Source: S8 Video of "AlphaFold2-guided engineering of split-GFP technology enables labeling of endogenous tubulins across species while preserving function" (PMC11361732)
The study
The authors design a way to put a fluorescent tag on a cell's own tubulins, the building blocks of microtubules. A short piece of GFP (GFP11) with flexible linkers is inserted into an internal loop of the tubulin; it can fluoresce only where the rest of GFP (GFP1-10) is also made. They test the tag in C. elegans, human cells and mouse oocytes.

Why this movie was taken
It is one of several movies examining the tag in dividing cells of the germline and early embryo. It shows a fertilized oocyte inside the uterus of a C. elegans hermaphrodite, at the time of female meiosis. Green is the endogenous beta-tubulin TBB-2 carrying the tag, with GFP1-10 supplied from the germline gene glh-1; magenta is histone-mCherry, which marks chromosomes. Single panel, spinning-disk confocal, one frame every 30 s for 20 min; the printed clock reads min:s. No scale bar is visible in the frames supplied.

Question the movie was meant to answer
Where is the tagged tubulin in the fertilized oocyte, and how do it and the chromosomes change over time?

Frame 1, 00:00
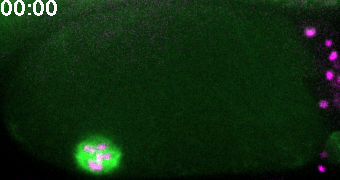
The C. elegans oocyte halts in meiotic prophase, then matures, is fertilized and completes two female divisions in the uterus, discarding surplus chromosomes into polar bodies. Its spindle forms without centrosomes: in other work, microtubules arising around the chromosomes are sorted and gathered into two poles by motors and crosslinkers. The spindle sits against the cortex, so the discarded set leaves with little cytoplasm. Here TBB-2 glows where the tagged tubulin meets germline-supplied GFP1-10, while histone-mCherry marks chromatin. The movie tests whether tagged tubulin enters this spindle and follows its remodelling as the chromosomes segregate.

The oocyte is already in meiotic division, with TBB-2 concentrated in one compact, rounded spindle beside the cortex near one end of the cell. Five or so condensed chromosome masses lie within it, some perhaps overlapping, since meiosis I should have six bivalents. They are dispersed rather than aligned in a single bar, which fits a spindle still organizing or a metaphase array seen partly end-on; one frame cannot separate these, nor firmly meiosis I from II. The faint, even TBB-2 across the cytoplasm is probably mostly unpolymerized tubulin. The compact histone-positive bodies beyond the opposite end are probably sperm nuclei outside the oocyte; no paternal chromatin is evident inside it in this plane.

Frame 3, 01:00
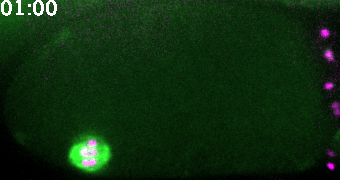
The oocyte is gathering its chromosomes onto a metaphase-like plate as the spindle takes on a clearer bipolar form. The scattered masses draw together within the first 30 s, and by 01:00 they form a narrow column across the middle of the spindle, with dense TBB-2 on both sides. The column runs roughly perpendicular to the nearby cortex, so the spindle axis probably lies along it. In other work, C. elegans meiotic spindles hold this parallel position through metaphase, then shorten and rotate.

The middle and lower masses are wider along the inferred axis, as expected of bivalents with their homologs facing opposite poles, which favours meiosis I without proving it. Microtubule motors, including chromosome-bound kinesins, and lateral microtubule bundles probably drive this congression. A spindle rolling into side view could produce part of the same change in one optical plane. Nothing yet indicates homolog separation.

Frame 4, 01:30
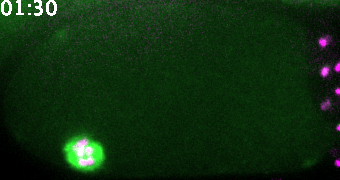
The oocyte remains in meiotic division with no homolog separation visible, but its chromosomes no longer form the neat column seen at 01:00. They now make a looser cluster: an oblique upper mass, smaller masses in the middle and a bar below, still enclosed by dense TBB-2. In other work, C. elegans bivalents at metaphase often form a rosette, which looks like a bar from the side and a ring from the pole. A spindle tilting or rolling against the cortex could therefore produce this change without the plate breaking up. Oscillating bivalents are a less likely cause, since tracking in other oocytes found no appreciable oscillation along the spindle during congression [PMC10329006]. The progressive congression and fixed spindle axis inferred at 01:00 may thus depend partly on view angle.

The spindle shifts by roughly an eighth of its length toward the near end of the cell. The oocyte's far edge and the sperm nuclei outside it move the same way, but the near edge hardly moves, so the spindle is probably sliding along the cortex as well as being carried with the oocyte. TBB-2 remains concentrated in the spindle, which does not clearly shorten in this interval.

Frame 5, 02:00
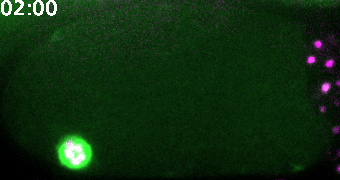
The spindle is becoming compact and rounder while its chromosomes form a ring around a small TBB-2-filled centre. Its TBB-2 outline, wider along one axis at 01:30, is now almost circular. Since 00:30 it has lost about a quarter of its area and a fifth of its length, while bright TBB-2 fills more of what remains. Tilting toward the viewer would shorten the projected outline, but a steady loss of both length and width points to real shortening and compaction. In other work, spindle shortening marks the passage from metaphase to anaphase and comes with rotation toward the cortex [PMC9851561].

The ring strengthens the rosette interpretation: the bivalents may lie around the spindle's circumference, seen nearly pole-on, with microtubule bundles between and alongside them. The column at 01:00 and this ring could then be one plate seen from different angles, so the loosening at 01:30 need not mean that alignment failed. A spindle turning while its homologs begin to loosen could also look like this. The ring shows no division into two sets, so homolog separation is still not evident.

The spindle keeps sliding toward the near end of the oocyte. The far edge shifts the same way, but the near edge hardly does, so only part of this movement can belong to the whole cell.

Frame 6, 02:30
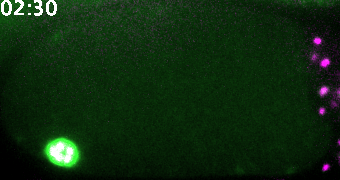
The oocyte still holds its chromosomes around a TBB-2-filled centre, but its spindle continues to compact, so metaphase is probably ending. The ring now looks like a larger lobed group and a smaller bar-like one, with TBB-2 in the gap between them. Two sets of homologs pulling apart could begin this way, but the unequal groups fit a tilted rosette at least as well, and no parallel plates have formed.

The TBB-2 outline has lost about a third of its area since 00:30 and is now flattened, longer along the cortex than across it. Tilt may contribute, but the continuous shrinkage fits shortening of the spindle, probably combined with rotation of its axis.

The spindle has moved by roughly a third of its width toward the near end of the oocyte, whereas the near edge stays in place and the far edge and a faint cortical TBB-2 patch barely shift. The spindle is therefore sliding along the cortex inside the cell, perhaps carried by cytoplasmic flow or motors, although the oocyte rolling about its long axis would contribute little in this direction.

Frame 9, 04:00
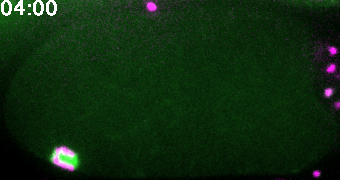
The oocyte has entered anaphase: its chromosomes now form two parallel bars with dense TBB-2 between them. The ring persisted at 03:00, opened into a C by 03:30, and by 04:00 the bars lie along the nearby cortex, one against it and one facing the cytoplasm. The spindle axis has therefore probably turned perpendicular to the cortex, so one set can be discarded. Because the ring passed smoothly into the bars, part of what I read as a pole-on rosette may have been early separation viewed obliquely.

The spindle has become smaller, and TBB-2 has faded from the chromosomes' outer faces, leaving histone-mCherry exposed there. Microtubules are probably being lost at the poles while those between the sets persist; in other work, these central microtubules help push the sets apart. The bars still join at one end, through either lagging chromatin or a tilted view.

The histone-positive body newly in focus at the oocyte's margin cannot be identified.

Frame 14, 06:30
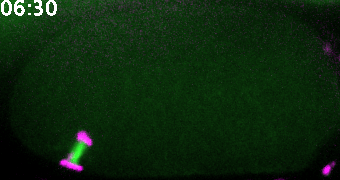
The oocyte is driving its two chromosome sets apart in late anaphase, with TBB-2 now confined to the midzone between them. Their separation grows about two-and-a-half-fold, mostly by 05:30, then slows. No TBB-2 caps remain on the outer chromosome faces, so elongating or sliding central microtubules probably push the sets apart, as laser ablation of this spindle supports in other work [PMC5684144], rather than poles pulling them.

The midzone narrows as it lengthens: from a broad barrel it loses nearly half its width during the fastest separation, then thins further to a rod by 06:30. Microtubules are probably being lost and bundled as the sets part; the contractile ring forming the polar body could also be squeezing them, but neither membrane nor ring is labelled. One set stays flat against the cortex, poised for disposal, while the retained set becomes compact and swings away from the near end of the oocyte.

The bridge seen at 04:00 resolves, but faint histone signal beside the midzone near the cortical set may be lagging chromatin or a tilted plate rim. A histone-positive spot seen briefly over the cytoplasm remains unidentified.

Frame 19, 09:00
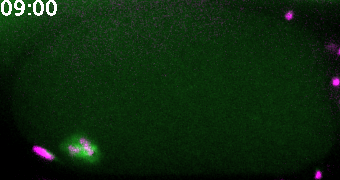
The oocyte has finished meiosis I and is building its second meiotic spindle around the chromosomes it kept. That second assembly settles the earlier uncertainty: the first division seen was meiosis I. The sets part by about a further quarter to 07:30, now because the cortical set slides along the oocyte edge toward the near end while the retained set stays inside. This swings the midzone from steep to nearly parallel with the cortex. The midzone thins to about half its TBB-2 signal by 07:00, then leaves only a faint curved strand at 07:30. The cortical set becomes a compact bar at the oocyte's edge, almost free of TBB-2, probably in the first polar body, and continues sliding away, although no membrane marker shows abscission. The possible laggard is no longer distinct from that set.

As the midzone disappears, the retained set opens into separate condensed masses. TBB-2 gathers among them by 08:00 and forms an irregular cloud that is fuller, but still elongated and uneven, by 09:00. Tubulin released from the midzone may be reused, but microtubules probably nucleate anew near chromatin, without centrosomes. The chromosomes show no obvious decondensation, consistent with skipping interphase. They are not yet clearly aligned, and the poles remain unclear.

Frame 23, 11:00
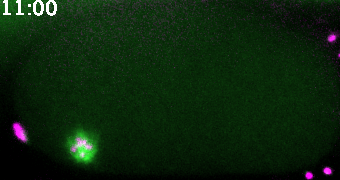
The oocyte is consolidating its second meiotic spindle: the irregular TBB-2 cloud becomes a dense, rounded structure enclosing the retained chromosomes. TBB-2 brightens mostly by 10:30, suggesting that microtubule assembly or bundling around chromatin is outpacing loss, although focus could contribute.

The chromosomes are still rearranging. They form an open, V-like spread in an elongated spindle at 10:00, then about five distinct masses around a TBB-2-filled centre at 10:30, and a less regular cluster at 11:00. Six sister-chromatid pairs are expected, so one may overlap another or lie out of plane. As in meiosis I, this could be a metaphase rosette turning toward the viewer, or continuing congression. Sister separation is not evident.

The first polar body's chromatin slides along the curved oocyte edge, increasing its distance from the spindle, which stays nearly in place. This suggests that the two are no longer rigidly coupled, probably through movement between the oocyte surface and its covering. A trace of TBB-2 at its trailing end may be midzone remnant.

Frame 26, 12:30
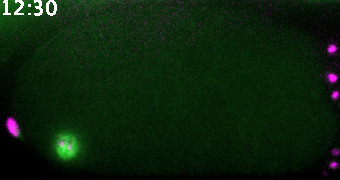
The oocyte probably still holds its second meiotic spindle at or near metaphase, with no clear sister separation. The chromosomes resolve from the irregular cluster into a ring of four or so masses around TBB-2 at 11:30, then into an arc facing a shorter bar at 12:00. The return of this arrangement supports a metaphase II rosette, built like that of meiosis I with microtubules running between the chromosomes. The arc and bar could also be two sister sets beginning to part, but no parallel plates follow.

At 12:30 only two small, faint chromosome masses remain, in a rounder, dimmer spindle. Chromosomes cannot vanish in 30 s, and the first polar body's chromatin stays bright, so the spindle has probably rolled or moved in depth, leaving much of its chromatin out of plane. The TBB-2 dimming is therefore weak evidence for microtubule loss. Spindle and polar body both shift toward the near end, partly with the whole oocyte, but the spindle moves farther, so it also shifts within the cell.

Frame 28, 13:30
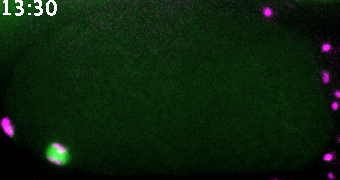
The oocyte has probably begun anaphase II, separating the sister chromatids left together by meiosis I. At 13:00 the chromosomes return to view as two groups on opposite sides of a compact spindle; by 13:30 both sit at its rim, slightly farther apart, with dense TBB-2 filling the space between. Their axis points roughly toward the nearby cortex, so one set is placed for discard into a second polar body. As in anaphase I, TBB-2 barely extends beyond the outer chromosome faces, which fits microtubule loss at the poles and pushing by those between the sets. A tilted rosette remains possible, but its centre would have to be chromosome-free along one whole band in both frames.

TBB-2 rebounds sharply at 13:00, so the 12:30 dimming was mostly a focus effect. The rebound is not a return to the 12:00 spindle, however: its outline is about a third smaller and its TBB-2 denser, then it shrinks further by 13:30. The second spindle has probably shortened and compacted before separation, as the first did. It also moves closer to the cortex, beyond the oocyte's overall shift, perhaps drawn there by cortical motors such as dynein.

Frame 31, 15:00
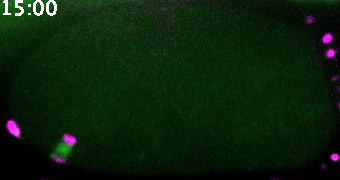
The oocyte is now clearly in anaphase II: the sister sets part along an axis roughly perpendicular to the cortex, so a tilted rosette no longer fits. Their separation grows by about three-quarters, slightly at first, then fastest between 14:00 and 14:30, and it is still increasing at 15:00. Allowing for the drift shared with the first polar body, the cortical set stays near the oocyte edge while the retained set moves inward, so the cortex probably acts as a backstop for an elongating spindle.

TBB-2 leaves the spindle's flanks and becomes a narrower column between the sets, with none evident on their outer faces. This repeats anaphase I and again favours pushing by central microtubules over pulling from poles. The column is dimmer by 15:00, probably through microtubule loss as the midzone matures. The cortical set also fades, most likely by tilting out of plane, so focus may contribute. No lagging chromatin is evident, and polar body closure cannot be judged without a membrane marker.

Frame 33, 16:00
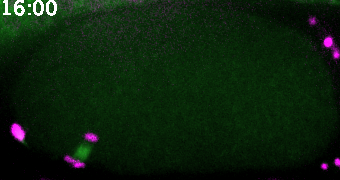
The oocyte is continuing anaphase II, and its sister sets have moved about a third farther apart since 15:00, more in the second half-minute than the first, with no plateau yet. The cortical set regains its full bar shape and brightness by 15:30, which supports tilt or focus as the cause of its earlier fading. At 16:00 it is uneven along its length, probably individual chromatids partly resolving.

TBB-2 remains as a midzone column that does not lengthen with the chromosomes: by 16:00 a dim gap separates it from the retained set. Microtubules near that chromatin have probably thinned out while overlapping central ones persist, and some that still link column to chromosomes may be too sparse to detect.

The whole spindle also slides along the cortex, away from the first polar body and beyond the oocyte's slight drift. Cytoplasmic flow or rolling of the oocyte could carry it. The faint TBB-2 trace trailing from that polar body persists, which fits a stable midzone remnant.

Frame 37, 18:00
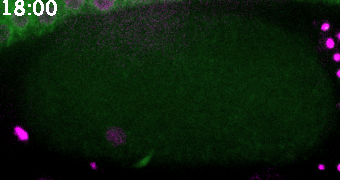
The oocyte is leaving meiosis II: the retained sister set is decondensing, probably into the maternal pronucleus. At 16:30 it is still a compact mass; by 17:00 it is round and dimmer, and by 17:30 it is about half again as wide and half as bright, while its total histone-mCherry signal holds steady. The same histone is therefore spreading through a larger volume. A nuclear envelope is probably forming and importing protein, though it is unlabelled. At 18:00 it dims again without widening, while the first polar body's chromatin also loses signal and the germline nuclei beyond the oocyte brighten, so much of that last step is probably a focal shift. The discarded set stays a condensed bar until 17:30, so decondensation looks specific to chromatin kept in the cytoplasm. Its reduction to a spot at 18:00 probably belongs to the same shift.

The TBB-2 midzone narrows and tilts; with its contact to the retained set clearly lost by 17:00, it slides along the cortex away from the discarded set, much farther than either set moves. Bundled microtubules thus outlast their chromosome attachments, and cortical flow may carry them. Closure of the second polar body remains unproven.

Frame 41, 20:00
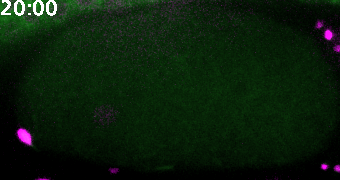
The oocyte is completing its exit from meiosis: the retained chromatin decondenses further while the last TBB-2 midzone disassembles. The probable maternal pronucleus widens by about a quarter until 19:00 and dims gently, as expected of spreading histone. Its brightness then halves by 19:30 without further widening, which decondensation alone should not produce. The nucleus is also moving inward from the cortex and toward the near end, so it is probably leaving the plane; the first polar body's steady signal does not exclude this, because the two lie apart and can shift in depth separately. Cytoplasmic flow may carry the nucleus. No sperm aster or paternal pronucleus is evident in this plane, and directed pronuclear migration has not clearly begun.

The midzone remnant curves and flattens against the cortex, losing about half its TBB-2 signal at 19:00, until only a faint sliver remains at 20:00. Its microtubules are probably depolymerizing, although a focal shift at 19:00 may contribute. The remnant and second discarded set slide together along the oocyte edge with a roughly steady gap, suggesting a shared surface movement. That set remains a small spot even as the first polar body regains size, so focus alone may not explain its shrinkage at 18:00; compaction or an end-on view may contribute.

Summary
The oocyte builds a centrosome-free spindle beside its cortex twice, each time discarding one chromosome set and keeping the other. At 00:00 the first spindle encloses about five visible chromosome masses. They pass through bar-like and ring-like arrangements, probably one metaphase rosette seen at changing angles, while the spindle slides along the cortex and shrinks by about a third to 02:30, probably shortening and rotating. By 04:00 the homologs form two bars; they separate fastest until 05:30, with TBB-2 concentrated between them, and part further as the cortical set slides along the oocyte edge. The midzone narrows throughout and dissolves by about 07:30. The retained chromosomes, apparently without decondensing, gather a second spindle from 08:00, conspicuous by 10:30 and more compact by 13:00. Sister separation probably begins around 13:00 and is clear by 15:00, again with TBB-2 between the sets and little on their outer faces. That geometry favours pushing by central microtubules, although force was not tested. From 17:00 the retained set swells and dims, probably forming the maternal pronucleus, while the midzone remnant fades to a sliver by 20:00. Completed polar body abscission was not visible.

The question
Tagged TBB-2 is concentrated in both meiotic spindles, above a faint, even cytoplasmic signal that is probably mostly unpolymerized tubulin. It surrounds and runs between the chromosomes before separation (00:00–03:00; 08:00–12:00), becomes confined to the midzone during both anaphases (from 04:00 to 06:30; from 14:00 to 16:00), and is lost as each midzone disassembles. Chromosomes go from clustered masses to separated sets, then to condensed discarded chromatin and one decondensing retained set. The movie answers location and sequence clearly. It only partly resolves congression, spindle rotation and the start of anaphase II, because one optical plane mixes tilt and focus with real change. The late fading of the pronucleus, at 18:00 and 19:30, is probably partly focal for the same reason. Without an untagged control, it cannot show that timing is normal.

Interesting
First, retained chromatin decondenses from 17:00, widening by half at constant total histone signal to 17:30, while discarded chromatin stays compact, at least until 17:30 and in the first polar body to 20:00. Polar bodies may lack enough import or decondensation factors. The difference is fairly certain, the cause speculative. Imaging nuclear envelope and import reporters in z-stacks, with import depletion, would test it.

Second, the second midzone leaves the retained set and slides along the cortex away from the discarded set, outlasting its chromosome attachments. Cortical flow may carry it, or it may mark a displaced abscission site. The movement is clear, the mechanism uncertain. Membrane and myosin markers, plus myosin inhibition, would distinguish these.

Third, the second spindle forms as the first midzone vanishes, without visible decondensation. Tubulin may be recycled, or microtubules newly nucleated near chromatin. The timing is well supported, the source unknown. Photoconverting midzone tubulin and depleting nucleation factors such as gamma-tubulin would separate these.

